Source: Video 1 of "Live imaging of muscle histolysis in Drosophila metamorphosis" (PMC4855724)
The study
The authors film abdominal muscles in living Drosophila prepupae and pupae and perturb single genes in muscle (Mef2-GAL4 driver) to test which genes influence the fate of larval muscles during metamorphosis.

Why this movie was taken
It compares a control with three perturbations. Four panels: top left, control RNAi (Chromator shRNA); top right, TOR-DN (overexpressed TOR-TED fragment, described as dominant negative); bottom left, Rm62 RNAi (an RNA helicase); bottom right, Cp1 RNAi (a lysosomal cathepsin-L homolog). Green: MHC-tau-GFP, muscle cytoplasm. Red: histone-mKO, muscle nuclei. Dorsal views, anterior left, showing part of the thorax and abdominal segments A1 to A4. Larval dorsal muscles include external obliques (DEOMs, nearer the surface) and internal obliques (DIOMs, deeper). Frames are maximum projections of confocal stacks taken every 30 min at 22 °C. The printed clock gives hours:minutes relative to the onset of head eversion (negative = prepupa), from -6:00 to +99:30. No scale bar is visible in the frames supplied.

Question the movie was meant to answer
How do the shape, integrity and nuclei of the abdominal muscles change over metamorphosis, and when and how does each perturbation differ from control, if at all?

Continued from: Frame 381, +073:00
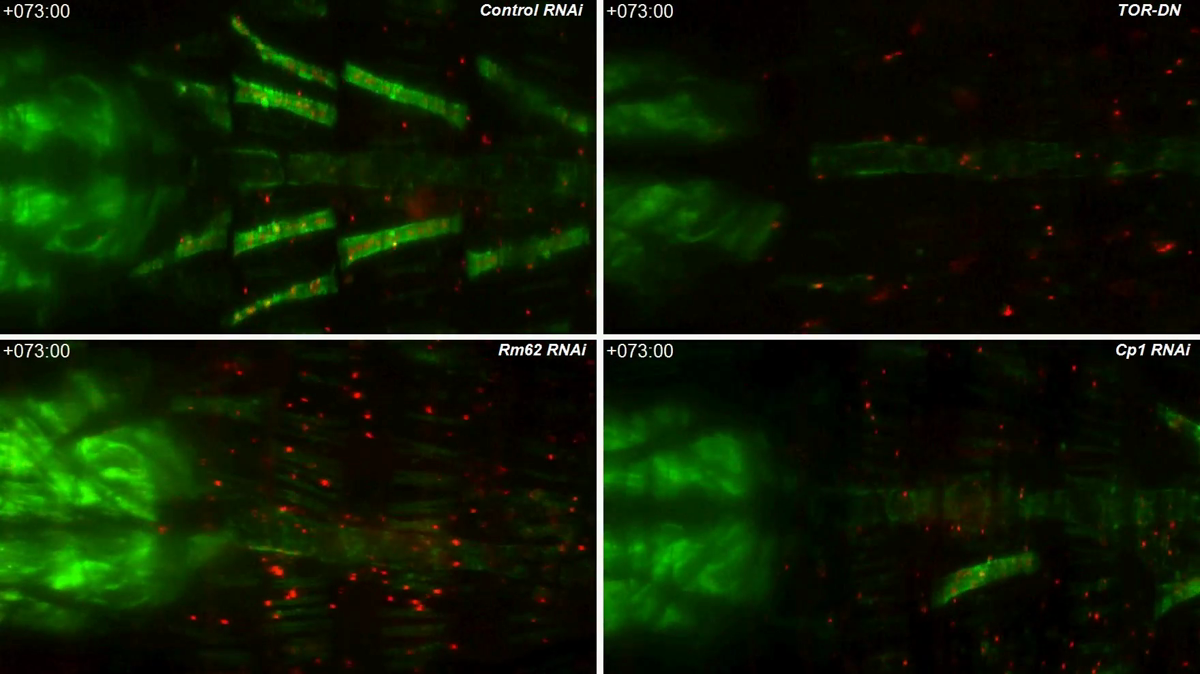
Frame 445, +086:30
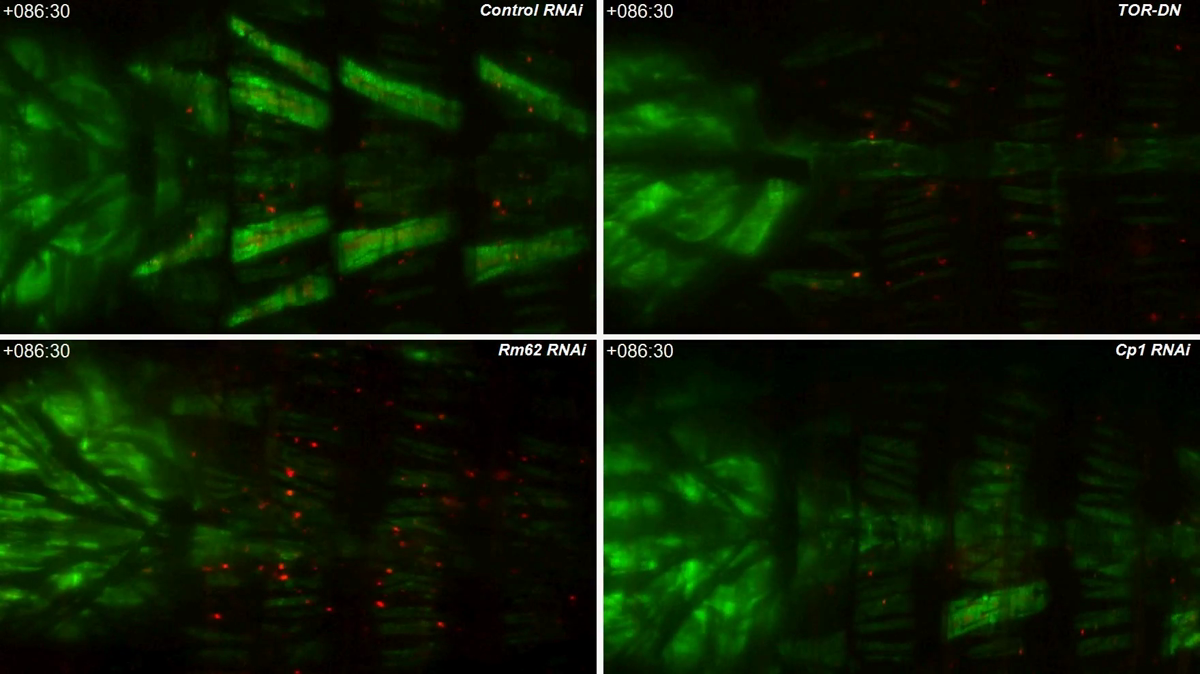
The surviving internal obliques are building mass while adult abdominal muscle forms in all four animals. Control fibres widen steadily into thick, blunt-ended bands with nuclei in a central file, which supports late thickening of the temporary muscles. The persisting Cp1 RNAi fibre widens too, so a fibre that escapes earlier loss can still regrow.

TOR-DN adult fibres become visible as faint parallel rows from about +75:00 and form clear segmental sets by +84:00. Their near-absence at +73:00 was therefore delay or dimness, and TOR-DN, like Rm62 RNAi, loses its larval muscles without blocking adult myogenesis. Neither shows thick internal obliques. Cp1 rows become distinct in each segment, while the control's stay faint between the larger bands. Bright Rm62 nuclei outside fibres keep thinning out.

TOR-DN flight muscle brightens, narrowing its lag, but unevenly: on one side only, the rear of the muscle field resolves into an isolated, much brighter bar, possibly a misattached or overcontracted bundle. The dark streaks that sharpen across the thoraces, clearest in Rm62 from about +79:30, are probably pigmenting bristles shadowing the muscle, though some could be gaps between fibres.

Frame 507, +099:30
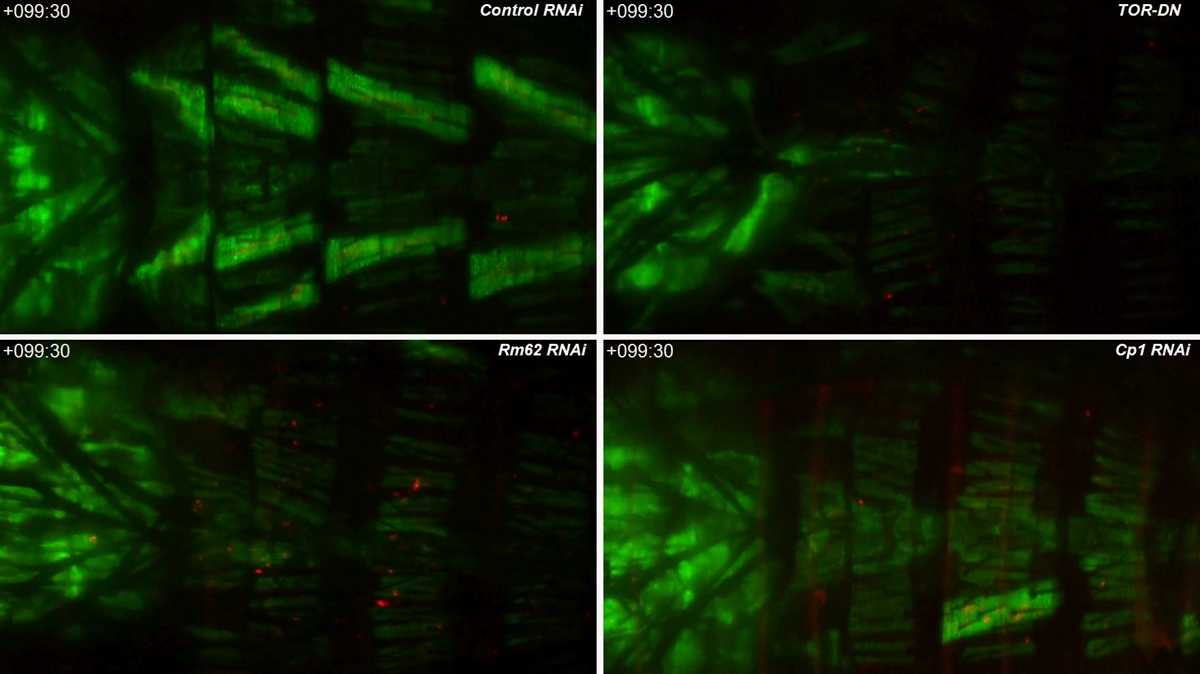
The muscle system is settling into its late-pupal arrangement, with growth of the surviving internal obliques apparently levelling off. Control fibres stay anchored and nucleated but widen little more, while the most anterior pair sharpens into wedge-shaped bands. They outlast the movie, so their death after emergence (known from other work) is not seen here.

Adult fibres form denser, clearer segmental rows in Rm62 and Cp1 RNAi, and the broad Cp1 fibre persists among them, with part of another at the posterior edge. TOR-DN rows stay faint and no large internal obliques appear, so its loss, like Rm62's, is lasting within this window. Bright nuclei outside fibres keep thinning, consistent with slow clearance of larval remains.

Dark streaks now cross TOR-DN's thorax too, and short dark dashes mark the control and Cp1 bands, supporting shadowing by pigmented bristles. Diffuse stripes in the nuclear channel across Cp1, strengthening from about +93:00, are probably cuticle autofluorescence rather than histone-mKO. Pigmentation makes late brightness an unreliable measure of muscle mass.

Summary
Larval body-wall muscles are anchored syncytia that are either destroyed or remodelled at metamorphosis. In the control, some external obliques begin to draw in from about -2:00 to -1:30. Around 0:00 to +1:00 the abdomens shorten, as expected if muscle contraction helps evert the head. By +4:30, control external obliques are fragmenting over persisting internal obliques, and debris clearance lasts much longer. The internal obliques rotate toward the body axis and narrow (+18:00 to +24:00), reach ragged spindles with nuclei gathered at mid-length by +46:00, then straighten by +59:30, spread their nuclei into a central file and thicken until about +86:30. Posterior fibres lose their visible middles around +46:00 but keep both ends in place and refill, so thinning followed by regrowth fits atrophy within living, attached fibres. From other work, the rotation and nuclear migration are normal remodelling steps [PMC4785973]; the muscles die after adult emergence, outside this movie. Meanwhile, thoracic blocks, probably flight muscle, appear by +46:00, a probable dorsal vessel by +59:30, and thin adult abdominal fibres from about +64:00. The new adult muscles appear in all four animals, so the perturbations mainly spoil survival of larval muscle.

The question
The movie answers this partly. Control fibres shed the external layer (+4:30), thin (+18:00, +46:00) and regrow with nuclei in central files (+99:30). TOR-DN muscle shortens on time, but its abdomen keeps sliding backward until about +7:00, whereas the others stop by +2:00. It is still in broad blocks at +4:30, then collapses into rounded, nucleated bodies (+18:00) that largely break up by +46:00; no large internal obliques follow. Rm62 RNAi clears external obliques on time, but its internal obliques disintegrate from about +18:00 and are gone by +28:00. Cp1 RNAi resembles control until about +24:00, then loses most fibres between about +32:30 and +68:30, without the mid-length nuclear clusters of control; one broad fibre and part of another at the posterior edge remain at +99:30. Timing and form are clear, but mechanism, penetrance and attachment are not, with one animal per genotype and projected depth.

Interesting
1. TOR-DN muscle retracts hours before it fragments (about +5:30 to +16:30), although larval muscle in its thorax already breaks up by about +8:00. Detachment and fragmentation may be separately controlled, and the delay may be regional. I am confident of the order here, but not that TOR signalling is responsible, because the construct's action is not shown. Test with tendon and membrane markers, a caspase reporter, TOR activity readouts and rapamycin.

2. One Cp1 RNAi fibre thickens while its neighbours vanish. In another study two thirds of internal obliques died after Cp1 RNAi, and nuclei failed to migrate whether or not the fibre survived [PMC4785973], so failed migration alone does not decide fate. A survival threshold or uneven knockdown could. Confidence is moderate for the observation and low for the cause. Test by measuring Cp1, autophagosomes and nuclear position per fibre, with rescue and more animals.

3. Rm62 RNAi nuclei look enlarged from -6:00 and persist long after MHC fades (+46:00). Larval growth may be altered, and chromatin may be cleared more slowly than contractile protein, although their stronger histone-mKO signal exaggerates size and stable histone-mKO would look similar. Confidence is moderate. Test with calibrated nuclear volume, DNA content and labelled hemocytes.

